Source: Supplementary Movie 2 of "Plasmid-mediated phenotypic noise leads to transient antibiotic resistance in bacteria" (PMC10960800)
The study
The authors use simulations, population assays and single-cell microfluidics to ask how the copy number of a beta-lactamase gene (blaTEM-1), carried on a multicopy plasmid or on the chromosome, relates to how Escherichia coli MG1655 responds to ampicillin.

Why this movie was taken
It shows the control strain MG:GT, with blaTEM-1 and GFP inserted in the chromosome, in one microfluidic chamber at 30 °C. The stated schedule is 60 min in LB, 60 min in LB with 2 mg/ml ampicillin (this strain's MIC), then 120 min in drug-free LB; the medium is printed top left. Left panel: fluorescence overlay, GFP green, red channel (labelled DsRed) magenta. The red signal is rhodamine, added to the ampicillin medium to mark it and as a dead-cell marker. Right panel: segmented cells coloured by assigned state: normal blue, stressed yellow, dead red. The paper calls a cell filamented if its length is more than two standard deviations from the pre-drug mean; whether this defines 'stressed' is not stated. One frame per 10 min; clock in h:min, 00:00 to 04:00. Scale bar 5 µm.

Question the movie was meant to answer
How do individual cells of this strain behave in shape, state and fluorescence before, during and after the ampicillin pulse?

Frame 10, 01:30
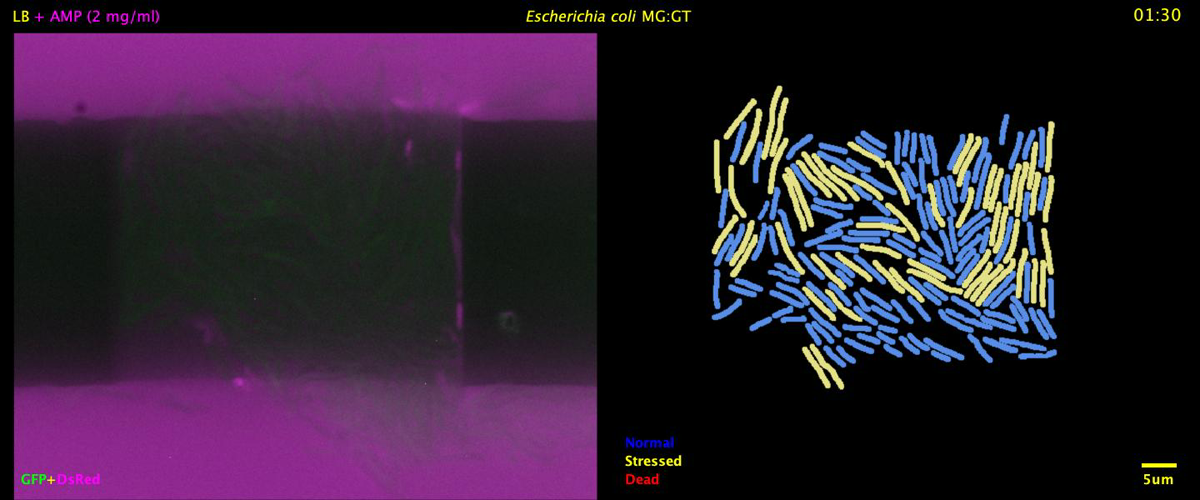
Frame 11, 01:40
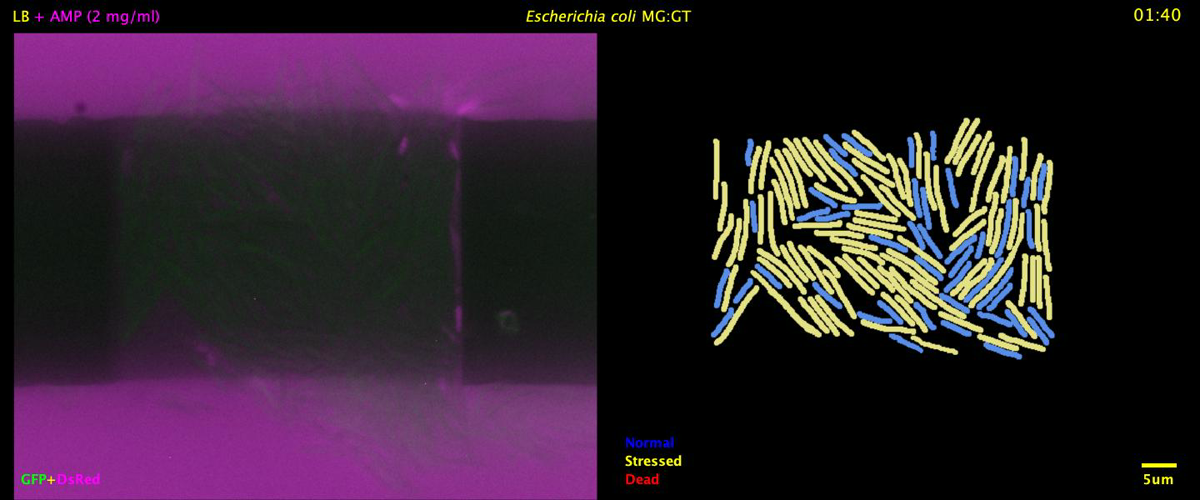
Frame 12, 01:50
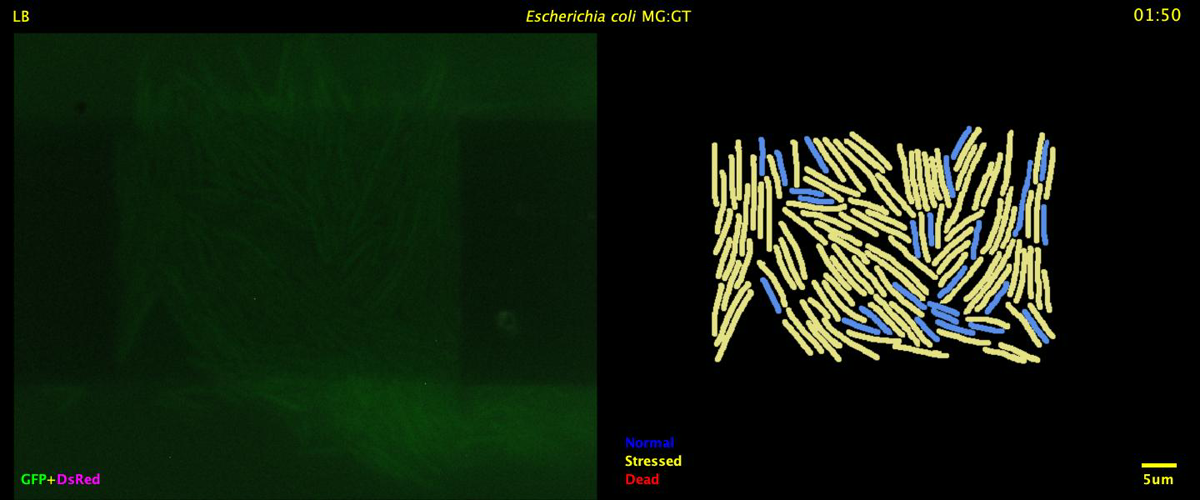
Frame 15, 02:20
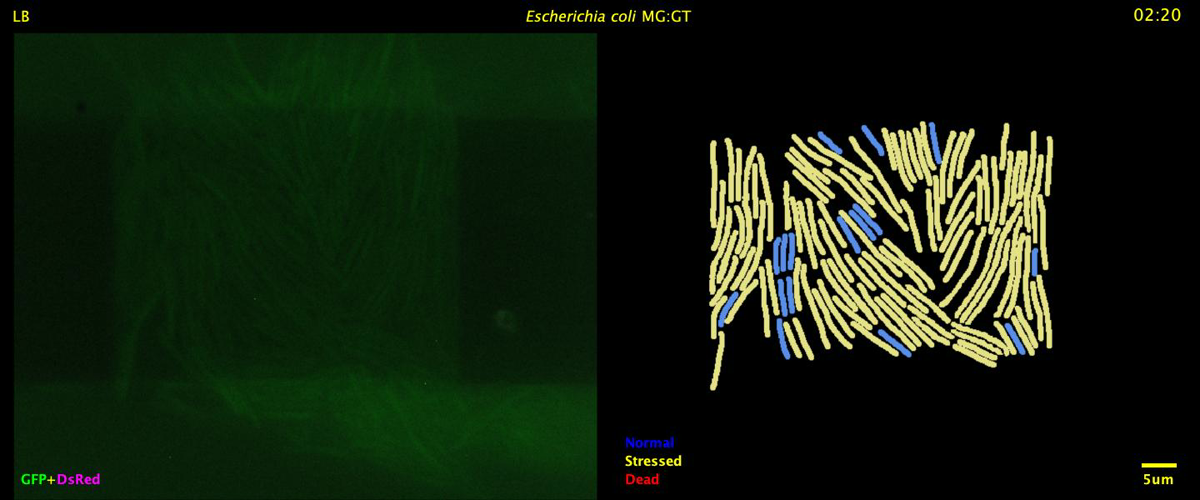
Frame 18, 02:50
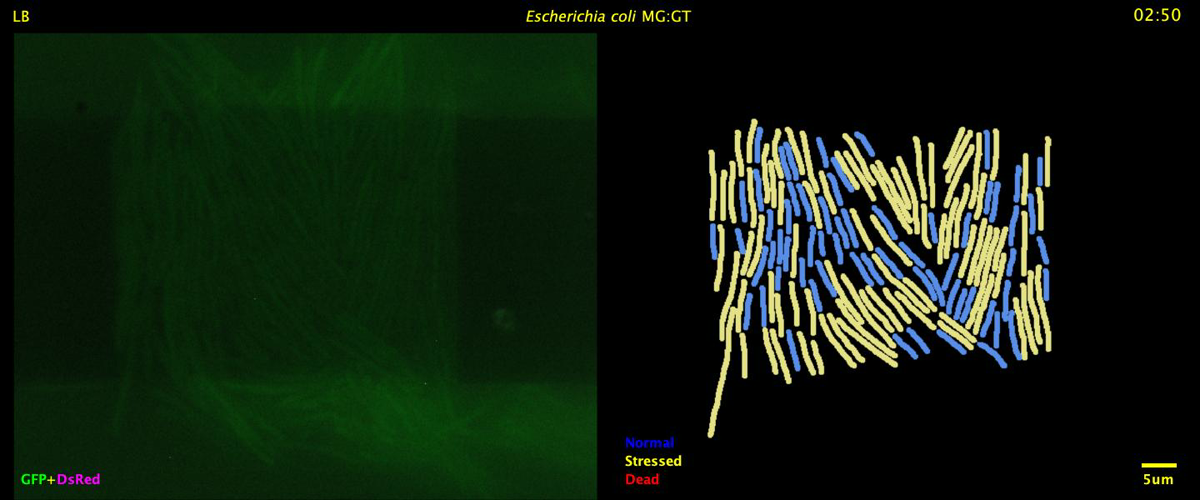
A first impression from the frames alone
Filament length nearly stalls for about an hour before division restarts. Typical length roughly doubles between 01:10 and 01:50 (about 4 µm to 7-10 µm). It then changes little from 02:10 to 02:40 (mostly 8-11 µm), although few divisions are evident and the medium is drug-free LB. If elongation had continued at the earlier rate without division, interior cells should have become clearly longer than 12 µm by 02:40. This is inference: elongation may slow after the pulse, through a post-antibiotic effect, PBP2/PBP1 damage, SOS or crowding pressure. Alternatively, filaments may already divide while both daughters stay near or above the 6.4 µm cutoff, or the longest cells may be expelled selectively. The notes treat this period as continued elongation with division blocked and do not address the plateau.

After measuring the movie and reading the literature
Flat average length likely hides continued growth
After the antibiotic is washed out the typical cell length stops rising for about half an hour, but the longest bacteria keep getting longer while short ones appear, so the flat average probably reflects growth balanced by uneven division rather than a halt in growth.

When ampicillin blocks septation, E. coli that still build side wall become filaments; once the drug goes, they may keep growing and then cut themselves up, or pause. The first reader saw length double, then go flat, and suggested elongation nearly stalled for an hour.

First, what could not be shown. An automatic stretch test over the whole chamber recovered a synthetic stretch in 18 of 18 windows but failed on frames where cells must be growing (1 of 13 and 0 of 18 accepted), so its plateau result, 10 stretched and 8 shrunk of 20 accepted, says nothing either way. Divisions were not counted and pre-drug elongation was not tracked.

The flat centre is real but shorter. Median length rises from 4.0 µm at 01:10 to 8.8 at 02:10, stays at 8.1-8.7 to 02:40, and drops to 6.4 at 02:50. The mean changes by a factor of 0.92, with an interval including no change.

The flatness hides a widening distribution. Objects under 6.4 µm go from 16 of 114 to 39 of 110, and those over 14 µm from 1 to 7, though the 90th percentile is nearly level after 02:20 and merged masks may swell the tail. In one fan of packed filaments at right, nine total 91.7 µm at 02:10 and 106.3 at 02:20, a 16% gain that stays at 13-21% if the matching is shifted by one; individually 7 of 9 lengthened, no better than random pairing would give. Four of four followed to 02:40 lengthened, on average from 9.3 to 14.3 µm, doubling in about 48 min, with individual values of 35-91. At lower left, two or three long filaments give way to stacked cells about half as long by 02:20.

My reading, at 75%, is that growth continued and uneven restart of division held the average flat. Growth is seen only in that fan, chosen by eye; division as the balancing cause is inferred. A near-stall everywhere is unlikely (8%), but modest slowing is not excluded. Loss of long cells into the channels, seen in fluorescence, may contribute.

The other movie, a different strain and dose, also has a flat median after washout, but is no replicate.

The paper plots the curve in Fig. S8B and the state fractions in Fig. 5C without discussing the flat top; Figs S5-S7 and S9-S12 do not resolve it. Growth with division blocked, followed by septation to normal length, is established for FtsZ-depleted filaments. Nothing new is demonstrated. Absolute lengths are about 1.7 times those of Fig. S8B, so trust ratios.

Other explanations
1) Elongation nearly stalls chamber-wide (post-antibiotic effect, PBP damage, crowding). For: flat median and mean; 90th percentile nearly flat after 02:20; automatic test does not refute it. Against: fan total up 16% in 10 min, 4 of 4 followed filaments longer after 30 min, both tails spread. 8%. 2) Modest slowing together with divisions. For: fan doubling 48-57 min against 38.7 min between divisions before drug in survivors as the paper reports, and against 43 min for the median rise in drug (0.0163/min); small steps at 02:00-02:20. Against: difference lies within matching error. 35%, overlaps the best explanation. 3) Long cells lost or cut off. For: fluorescence shows filaments protruding into the flow channels beyond the masks. Against: interior-only median is also flat (9.9, 8.2, 9.0, 7.9 µm), though the interior box itself excludes long cells. 12% as main cause, likely contributor. 4) Segmentation artefact. Against: two thresholds agree and the authors' Fig. S8B has the same form. For: merges can enlarge the upper tail. 5%.

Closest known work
PMC10960800 (source, opened): plots the same length curve in S8B; does not explain the flat top. PMC5061873 (opened, passages) is the nearest outside paper: FtsZ-deprived E. coli filaments keep growing largely unaffected with division arrested, and when FtsZ returns the potential sites become active and give normal-length cells. Same: growth uncoupled from division, recovery by septation. Different: genetic block, not an ampicillin pulse in a blaTEM-1 strain. PMC6884588 (opened, passages): cephalexin filamentation used to enrich persisters; not filament growth after washout. PMC9233674 and PMC4367913: abstract openings only. Left as new: at most a possible modest slowing after washout, which is not shown.

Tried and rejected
Segmentations that merged or over-split touching cells, replaced by an oriented-groove filter at two thresholds. A labelled plot failed, redone. GFP too dim and compressed for single-cell lengths. Automatic local-stretch test: passes a synthetic control, fails on frames known to be growing, so no conclusion drawn. The 7 of 9 count dropped as evidence because random pairing gives 6 of 9. Frame 10 of the other movie gives results identical to frame 9, probably a repeated frame; not in the window compared.

